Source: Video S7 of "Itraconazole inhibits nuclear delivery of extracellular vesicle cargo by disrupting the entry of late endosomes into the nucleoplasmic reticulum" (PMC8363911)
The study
The authors ask how material carried by extracellular vesicles reaches the nucleus of recipient cells, and test whether the antifungal drug itraconazole and related compounds affect late endosomes and the proteins VAP-A, ORP3 and Rab7.

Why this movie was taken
It repeats, in a second cell type, a live test of the drug. Human melanoma FEMX-I cells were treated with 10 µM itraconazole for 5 h. VAP-A-GFP (green) marks the endoplasmic reticulum and nuclear envelope, including its invaginations into the nucleus; Rab7-RFP (red) marks late endosomes. Single panel, one confocal optical section (0.2 µm), one frame every 60 s for 10 min (clock in min:s, 00:00 to 10:00). No scale bar.

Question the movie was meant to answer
Where are the late endosomes relative to the nuclear envelope and its invaginations in treated cells, and how do they move over 10 minutes?

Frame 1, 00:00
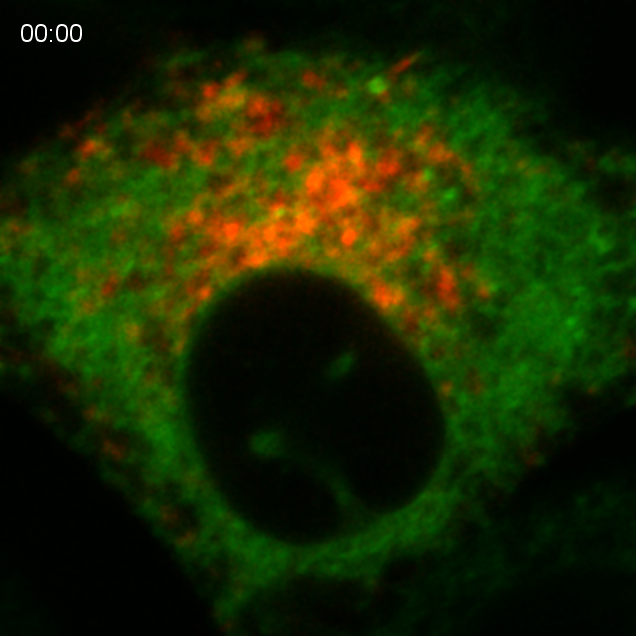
This FEMX-I melanoma cell keeps its late endosomes close to a continuous membrane system: VAP-A, an ER membrane protein, fills the reticulum and outlines the nuclear envelope, which is the same membrane folded around the nucleus. Late endosomes carrying Rab7 normally travel along microtubules, and VAP-A can tether them to the ER through lipid-binding ORP proteins. In earlier work from this field, VAP-A, ORP3 and Rab7 are proposed to draw late endosomes into envelope invaginations, where vesicle cargo could pass into the nucleus. Itraconazole, here after 5 h, tests whether that entry can be blocked; it also disturbs endosomal cholesterol export in other cells.

At the start, the late endosomes crowd the cytoplasm on one side of the nucleus, probably around the microtubule-organising centre, with some pressed close to the envelope and fewer scattered peripherally. The envelope itself still invaginates: a curved VAP-A fold enters from the side opposite the cluster and ends in a swelling, and a separate patch is probably another fold cut across. Neither contains distinct Rab7 signal, so endosomes sit outside the nucleus in this plane. That fits blocked entry, but one thin section without the control cannot show it, and the nearby folds open away from the main endosome pool.

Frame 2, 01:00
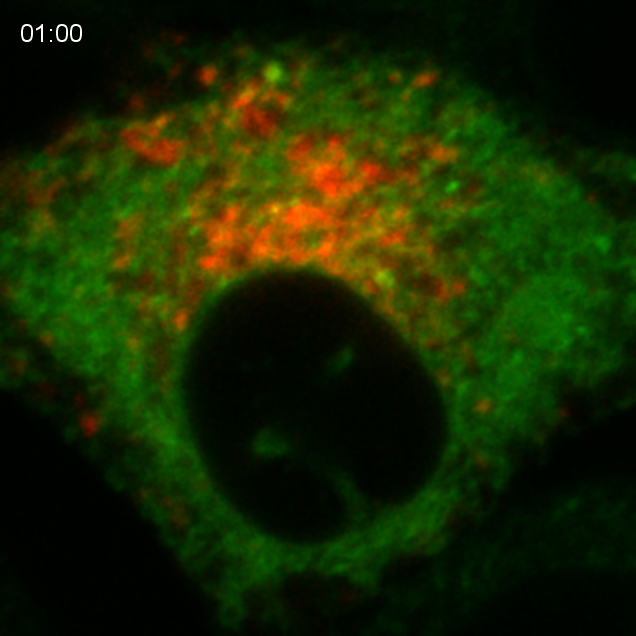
The late endosomes are still being transported after 5 h of itraconazole, so the drug has not simply frozen traffic. Within one minute the Rab7 compartments have regrouped: the pool beside the nucleus persists, but its members have new positions, and some outlying endosomes now form a denser patch near the cell edge. The bright Rab7 group that flanked the envelope is much reduced, having moved along the cytoplasm or out of this thin plane. Motors can carry an endosome several micrometres in a minute, so individuals cannot be matched with certainty. A stable pool with changing members suggests inward, dynein-driven transport roughly balances outward transport.

The nuclear envelope is far steadier. Its curved VAP-A fold, terminal swelling and separate patch barely change, and none gains distinct Rab7 signal. Endosomes therefore move along the nuclear surface without visibly entering these folds, consistent with a block after transport, at docking or entry, though one minute without the control cannot establish it.

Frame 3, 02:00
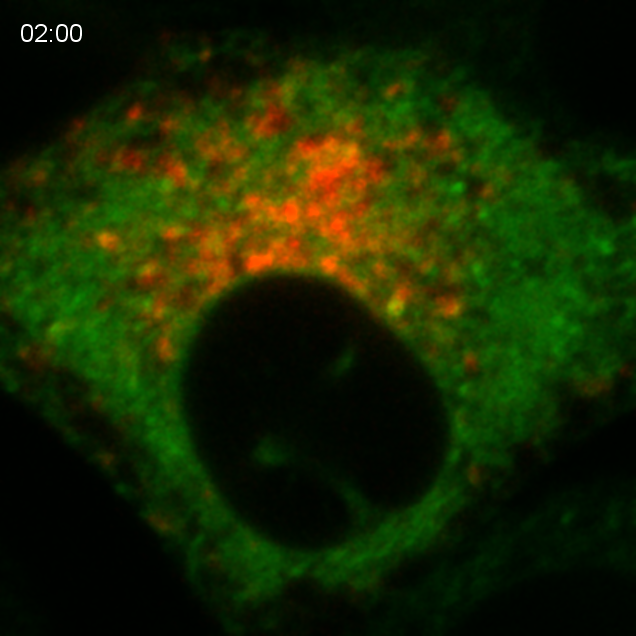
The late endosomes keep exchanging places within a pool that itself stays put. Beside the nucleus, the near-continuous Rab7 band has broken into more separate compartments, two of them now bright against the envelope, while the cluster farther out persists. The denser patch near the cell edge has dispersed into scattered spots, so it was a passing encounter, not a lasting accumulation. This looks more like short, reversible runs and pauses on microtubules than net delivery in one direction, although some endosomes have probably just crossed the optical plane.

Reaching the nuclear surface is evidently still possible under itraconazole. The folds keep their shape and remain without distinct Rab7 signal, even as endosomes abut the outer envelope, so proximity alone has not led to visible entry here. A VAP-A-rich body beside the envelope appears to have shifted along it with Rab7 signal alongside, perhaps a tethered endosome, though an overexpression aggregate is equally possible.

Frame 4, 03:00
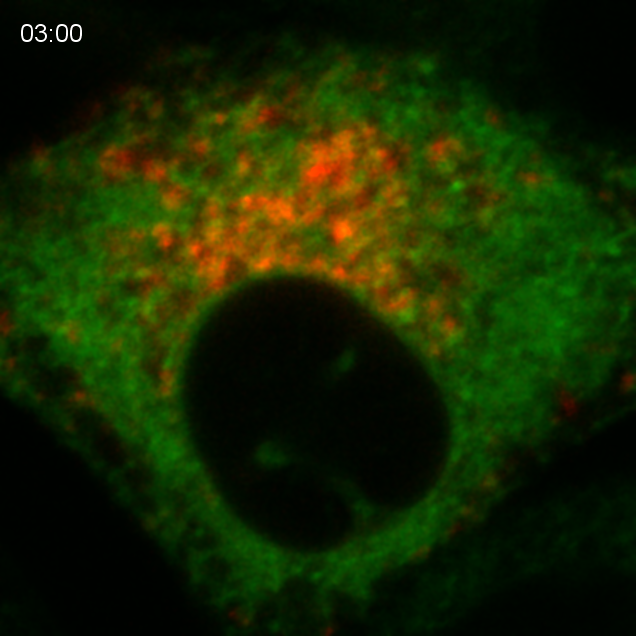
The late endosomes' contact with the nuclear surface looks short-lived, while their central gathering place endures. The two bright Rab7 compartments against the envelope have given way to smaller, dimmer ones spread along it, so their contents either moved off or left the optical plane. The cluster farther out persists for a third minute, as expected if microtubules converge there and dynein keeps returning endosomes to it. Other Rab7 compartments have gathered into small groups toward the periphery, including near cell edges on both sides, so outward traffic probably continues too.

The VAP-A-rich body beside the envelope is fainter but still there, a little farther along the same nuclear shoulder, and the Rab7 signal over it has about halved. A body that slides along the nucleus while its Rab7 fades gives little support to a lasting endosome tether at a fixed site on the envelope, though a focal shift could also dim both.

The folds keep their positions, although the stalk of the curved one is fainter, probably as it tilts slightly out of the section. Neither shows distinct Rab7 signal, so turnover at the surface still brings no visible entry.

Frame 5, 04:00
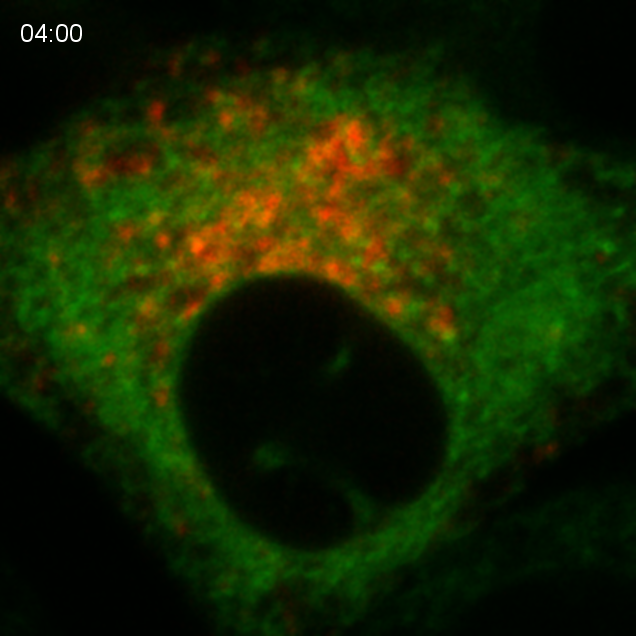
The late endosomes again build up along the nuclear surface facing their pool, so the thinning of a minute ago was a fluctuation rather than a retreat. Rab7 now forms a broad patch against the envelope nearest the pool, with an elongated compartment on one shoulder of the nucleus and compact ones on the other. The outer cluster has loosened into strands, and the peripheral group on one side has dispersed or left the plane. Some cluster members may have moved inward along microtubules, but a minute between frames hides their paths.

On the second shoulder, a small VAP-A-rich spot touches a Rab7 compartment. It may be the body that has been sliding along this shoulder, now farther round, or a separate ER domain that has come into focus; contact alone does not prove a tether.

The curved fold's stalk remains faint, while its swelling and its base at the envelope hold their places, so the fold has not withdrawn. Both folds still lack distinct Rab7 signal, and the endosomes are gathering on the side away from the curved fold's opening.

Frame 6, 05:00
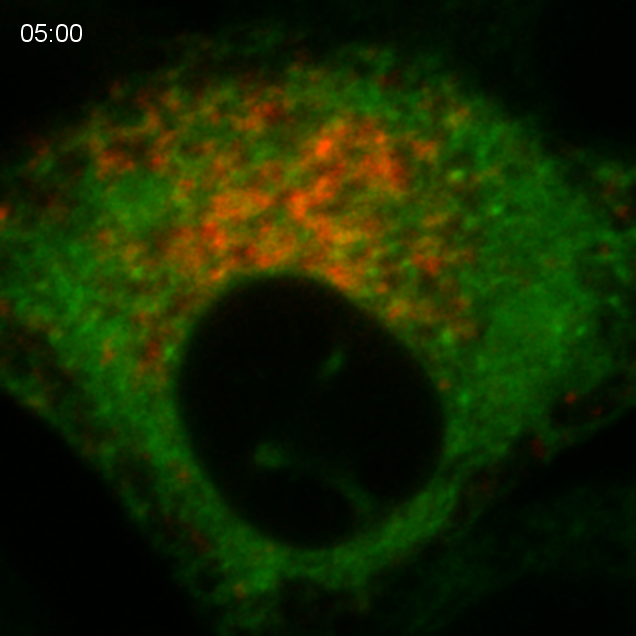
The late endosomes are loosening their hold on the nuclear surface again, so the build-up at 04:00 lasted no more than about a minute or two. The broad Rab7 patch against the envelope has thinned, with more signal now just outward of it. The elongated compartment on one shoulder is gone and the compact ones on the other are dimmer. Farther out, the central cluster has opened into two limbs, one reaching toward the nucleus. Endosomes lined up on shared microtubules could produce this, though tubular Rab7 compartments or out-of-focus neighbours could too.

Several small VAP-A-rich spots lie in the cytoplasm, many without an obvious Rab7 partner. Such spots therefore need not be endosome tethers. The one on the second shoulder keeps its place as its Rab7 neighbour fades, which weakens the tether reading there too.

The curved fold's stalk is clear again, so its two faint minutes were probably a tilt through the plane, not retraction. Both folds have now held for five minutes without distinct Rab7 signal. Their persistence suggests that any barrier lies in endosome entry rather than in loss of the invaginations.

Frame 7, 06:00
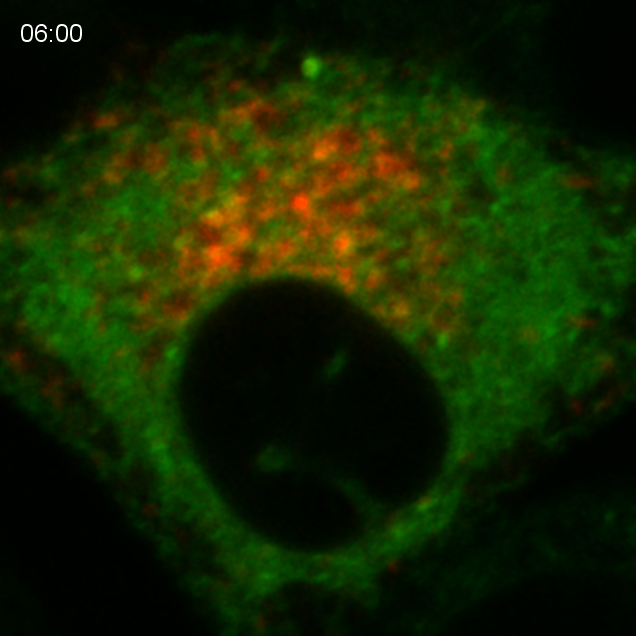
The late endosomes have rearranged again without leaving their central pool. The two Rab7 limbs have broken into separate compartments, including a compact bright one in mid-pool and a group nearer one shoulder of the nucleus. Dispersal within a minute fits endosomes briefly lined up on shared tracks better than stable tubules, although tubules can also break up quickly. A thin line of Rab7 signal now follows the envelope facing the pool, so contact with the nuclear surface continues.

On the far side of the nucleus, where almost no Rab7 was evident a minute ago, a compact late endosome now lies along the envelope about a fifth of a nuclear length from the mouth of the curved fold, and a fainter one lies nearer the mouth. Endosomes can therefore travel to this side, away from the pool, despite the drug. The fold itself and the separate patch still lack distinct Rab7 signal.

A bright, round VAP-A body without obvious Rab7 has appeared near the cell edge. Similar bodies lay near this edge at 00:00 and 01:00, so it probably moves in and out of the plane, perhaps as an overexpression aggregate or ER whorl, and does not bear on tethering.

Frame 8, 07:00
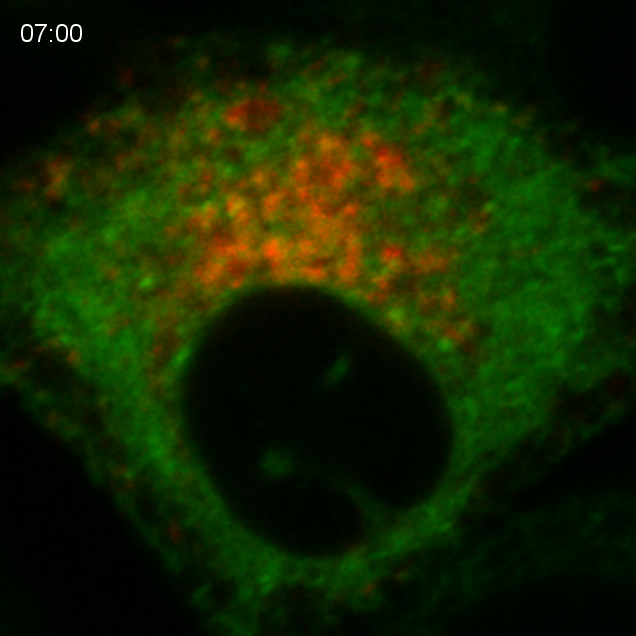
The late endosomes have drawn together within their pool. Compartments that were spread from side to side a minute ago now form a denser Rab7 mesh from mid-pool almost to the envelope, with some still along one shoulder of the nucleus. The bright Rab7 lies no closer to the nucleus on average, so this is a sideways gathering more than net inward transport; endosomes entering the plane could contribute. The thin Rab7 line on the envelope is gone, and a VAP-A rim mostly separates the endosomes from the nucleus.

Toward the cell edge, a broad Rab7 patch lies over a gap in the VAP-A network. A patch like it has been near this place since 00:00, and it now has one bright side. It may be a swollen late endosome, as drug-induced cholesterol retention can produce, or a cluster; without the control, neither can be assigned to the drug.

By the curved fold, the compartments seen at 06:00 have gone, leaving only a trace near the mouth, so that approach was probably brief. Both folds keep their shape and still lack distinct Rab7. The round VAP-A body has also vanished, consistent with passage through the plane.

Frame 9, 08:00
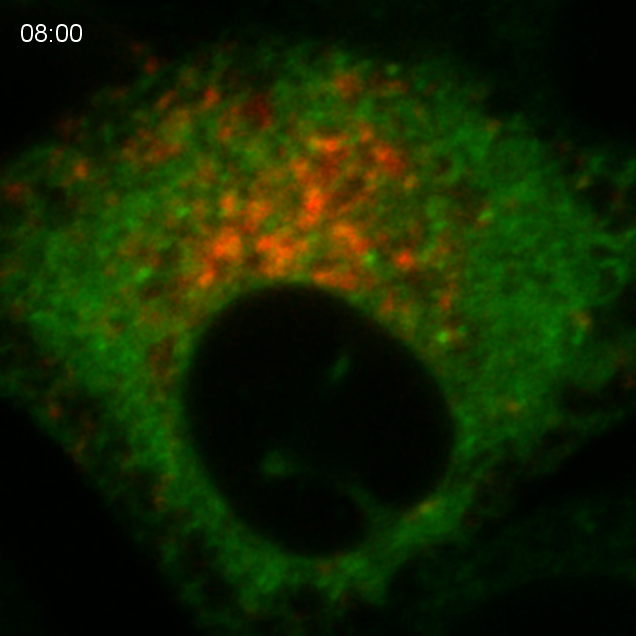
The late endosomes separate again, so the gathering at 07:00 was another brief fluctuation. The dense Rab7 mesh has resolved into distinct clumps with VAP-A-rich ER between them, the clearest clumping of the movie so far. One elongated compartment or row still lies close to the envelope, while the group along the nuclear shoulder has thinned. More Rab7 spots now dot the cytoplasm toward one cell edge, which fits some outward, probably kinesin-driven, transport, although focus could contribute.

The broad patch near that edge has lost its bright side, probably because a neighbouring endosome moved off, but the gap in VAP-A beneath it is deeper. That favours one discrete body displacing the ER over a cluster coming apart; whether it is a swollen endosome remains open.

On the far side of the nucleus, a bright, elongated Rab7 compartment overlapping VAP-A lies along the envelope, much where one lay at 06:00 and about a sixth of a nuclear length from the curved fold's mouth. Late endosomes thus return to this stretch of envelope under itraconazole without appearing in either fold. That fits a block after arrival, but the compartment has not reached the mouth, and a rarely visited opening could look the same.

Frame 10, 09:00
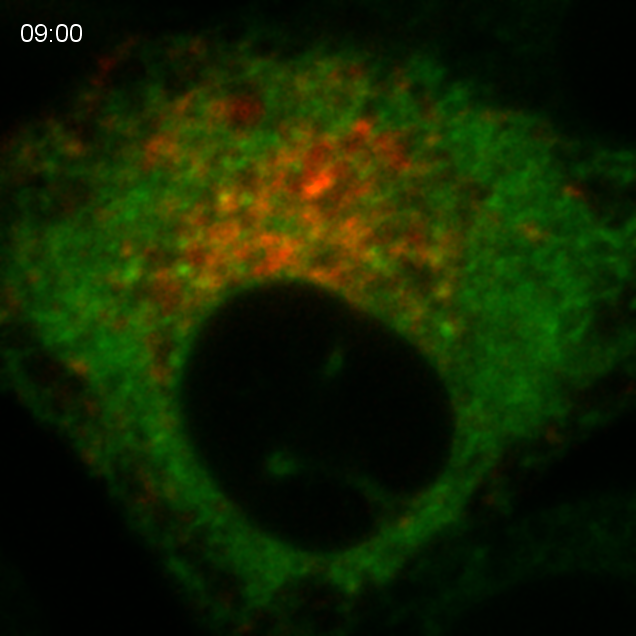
The nucleus makes its largest turn yet, about 5 degrees in a minute, and carries both folds with it while the surrounding ER barely turns. This swings the curved fold's mouth along the far side toward the Rab7 compartment lying there, now about a tenth of a nuclear length away. The compartment, or a replacement, is dimmer. Motors pulling on the envelope could turn the nucleus, but nothing here reports force. Neither fold has gained distinct Rab7, so even this closer approach has produced no visible entry.

The late endosomes stay pooled between the nucleus and the cell edge. Their clumps have loosened into a more even Rab7 mesh around one bright, elongated compartment in mid-pool. The ER meshwork is as crisp as before, so this is probably dispersal of clusters rather than lost focus. Contact with the facing envelope is about as slight as a minute ago.

The gap in VAP-A near the cell edge is larger and rounder, with dim, uneven Rab7 over it. One discrete body remains likelier than a cluster; a drug effect still needs the control.

On the second shoulder, the VAP-A spot keeps its place as the envelope turns past it and as Rab7 beside it fades. It is therefore probably fixed to cytoplasmic structures, not the envelope.

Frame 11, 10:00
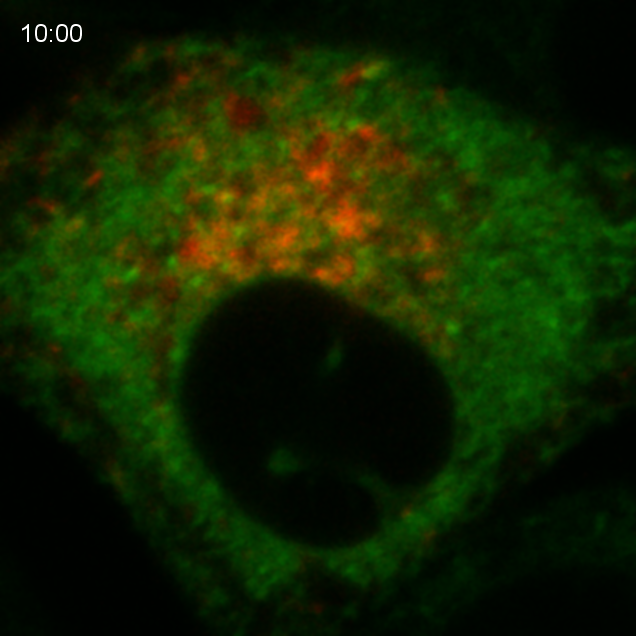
The late endosomes end the ten minutes still mobile and still outside the folds. The Rab7 mesh has regrouped in part into clumps, one in mid-pool, another nearer the nucleus and a pair close to the envelope, so the loosening at 09:00 was another short fluctuation. Short, elongated Rab7 compartments also appear near the cell edge, probably endosomes on peripheral microtubules, so itraconazole has not collapsed them all around the nucleus.

The dim Rab7 body persists in a deep gap in VAP-A, which favours one slow-moving organelle over a passing cluster. Its Rab7 shows no clear rim, as a swollen endosome cut through its middle should, though a section grazing its surface could hide one.

The nucleus has now turned about 17 degrees since 00:00, far more than the cytoplasm around it, and its folds have turned with it. A small Rab7 spot lies within about a tenth of a nuclear length of the curved fold's mouth, perhaps a different endosome from before, with a second farther off. Both folds persist without distinct Rab7. Across the movie, transport and invaginations survive without visible entry, consistent with a late block, but one optical section of one cell cannot prove it.

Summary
This treated melanoma cell keeps two membrane systems with different dynamics. Its late endosomes exchange places every minute, while the VAP-A-labelled nuclear envelope and its invaginations last throughout, turning slowly as one body. The Rab7 pool stays on one side of the nucleus, probably around the microtubule-organising centre. Dynein probably returns endosomes there while kinesin carries others outward.

Bright endosomes touch little of the facing envelope at 00:00, most of it at 02:00 and 04:00 (about two fifths), less at 03:00, and little again from 05:00 apart from a slight rise at 06:00. They gather sideways at 07:00, form distinct clumps at 08:00, loosen at 09:00 and partly regroup at 10:00. Contacts with the nuclear surface are therefore repeated but mostly brief. Total Rab7 signal falls steadily by about 30% and VAP-A by 13%, probably bleaching, so slow dimming says nothing about traffic.

The curved fold enters from the side opposite the pool and keeps its terminal swelling; a separate intranuclear VAP-A patch also persists. Rab7 compartments visit the envelope on that side at 06:00 and from 08:00, coming within about a tenth of a nuclear length of the mouth at 09:00 and 10:00, yet distinct Rab7 never appears inside either structure.

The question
The movie answers this partly. Late endosomes lie in the cytoplasm, mainly in the pool beside the nucleus, with some touching the outer envelope, chiefly at 02:00 and 04:00. They move as a constantly rearranging population, but minute intervals hide individual paths and speeds. None is distinctly visible within an invagination in any frame.

The two sister movies of this cell type look different: in each, Rab7 compartments lie within or beside an intranuclear VAP-A fold, and in one a bright compartment stays at a fold's tip for all ten minutes. They should be the DMSO and hydroxy-itraconazole cells, though the files do not say which is which. In colon carcinoma cells, itraconazole separates Rab7 from VAP-A and ORP3 while hydroxy-itraconazole does not (PMC10415338), so both should permit entry. This comparison fits itraconazole blocking docking or entry after transport. It does not prove it: there is one cell per movie, the section could miss endosomes, and here the mouth faces away from the pool.

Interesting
1. The nucleus rotates. The line joining the curved fold's swelling to the separate patch turns about 17 degrees in ten minutes, always the same way apart from one still minute, and fastest between 08:00 and 09:00 (about 5 degrees). The surrounding ER turns by only a few degrees, and the folds keep their spacing to within about 10%, which argues against stage drift or tilt. Dynein and kinesin move nuclei in other cells through nesprins (PMC11310688), but the motor here is a guess. Rotation carries the fold's mouth toward endosomes waiting on that side. Confidence is high for the turn, low for its cause. Test with z-stacks, chromatin landmarks and dynein inhibition.

2. A dim Rab7 patch over a gap in VAP-A sits near the same place toward the cell edge from 00:00, nearly vanishes at 04:00 and is clearest from 08:00 to 10:00, when the gap spans about an eighth of the nuclear length. It could be an enlarged, slow endosome with few ER contacts; itraconazole raises lysosomal cholesterol in fibroblasts (PMC12272866). It shows no clear Rab7 rim. Confidence is low to moderate. Test with LAMP1, filipin, electron microscopy and more control cells.

3. A VAP-A spot stays near one nuclear shoulder in every frame from 04:00 to 10:00 while nearby Rab7 changes and the nucleus turns past it. It is therefore probably held by the cytoplasm, as a stable ER domain or an overexpression aggregate, not attached to the envelope. Confidence is moderate for its persistence, low for its identity. Test with endogenous tagging, ORP3 labelling and faster imaging.

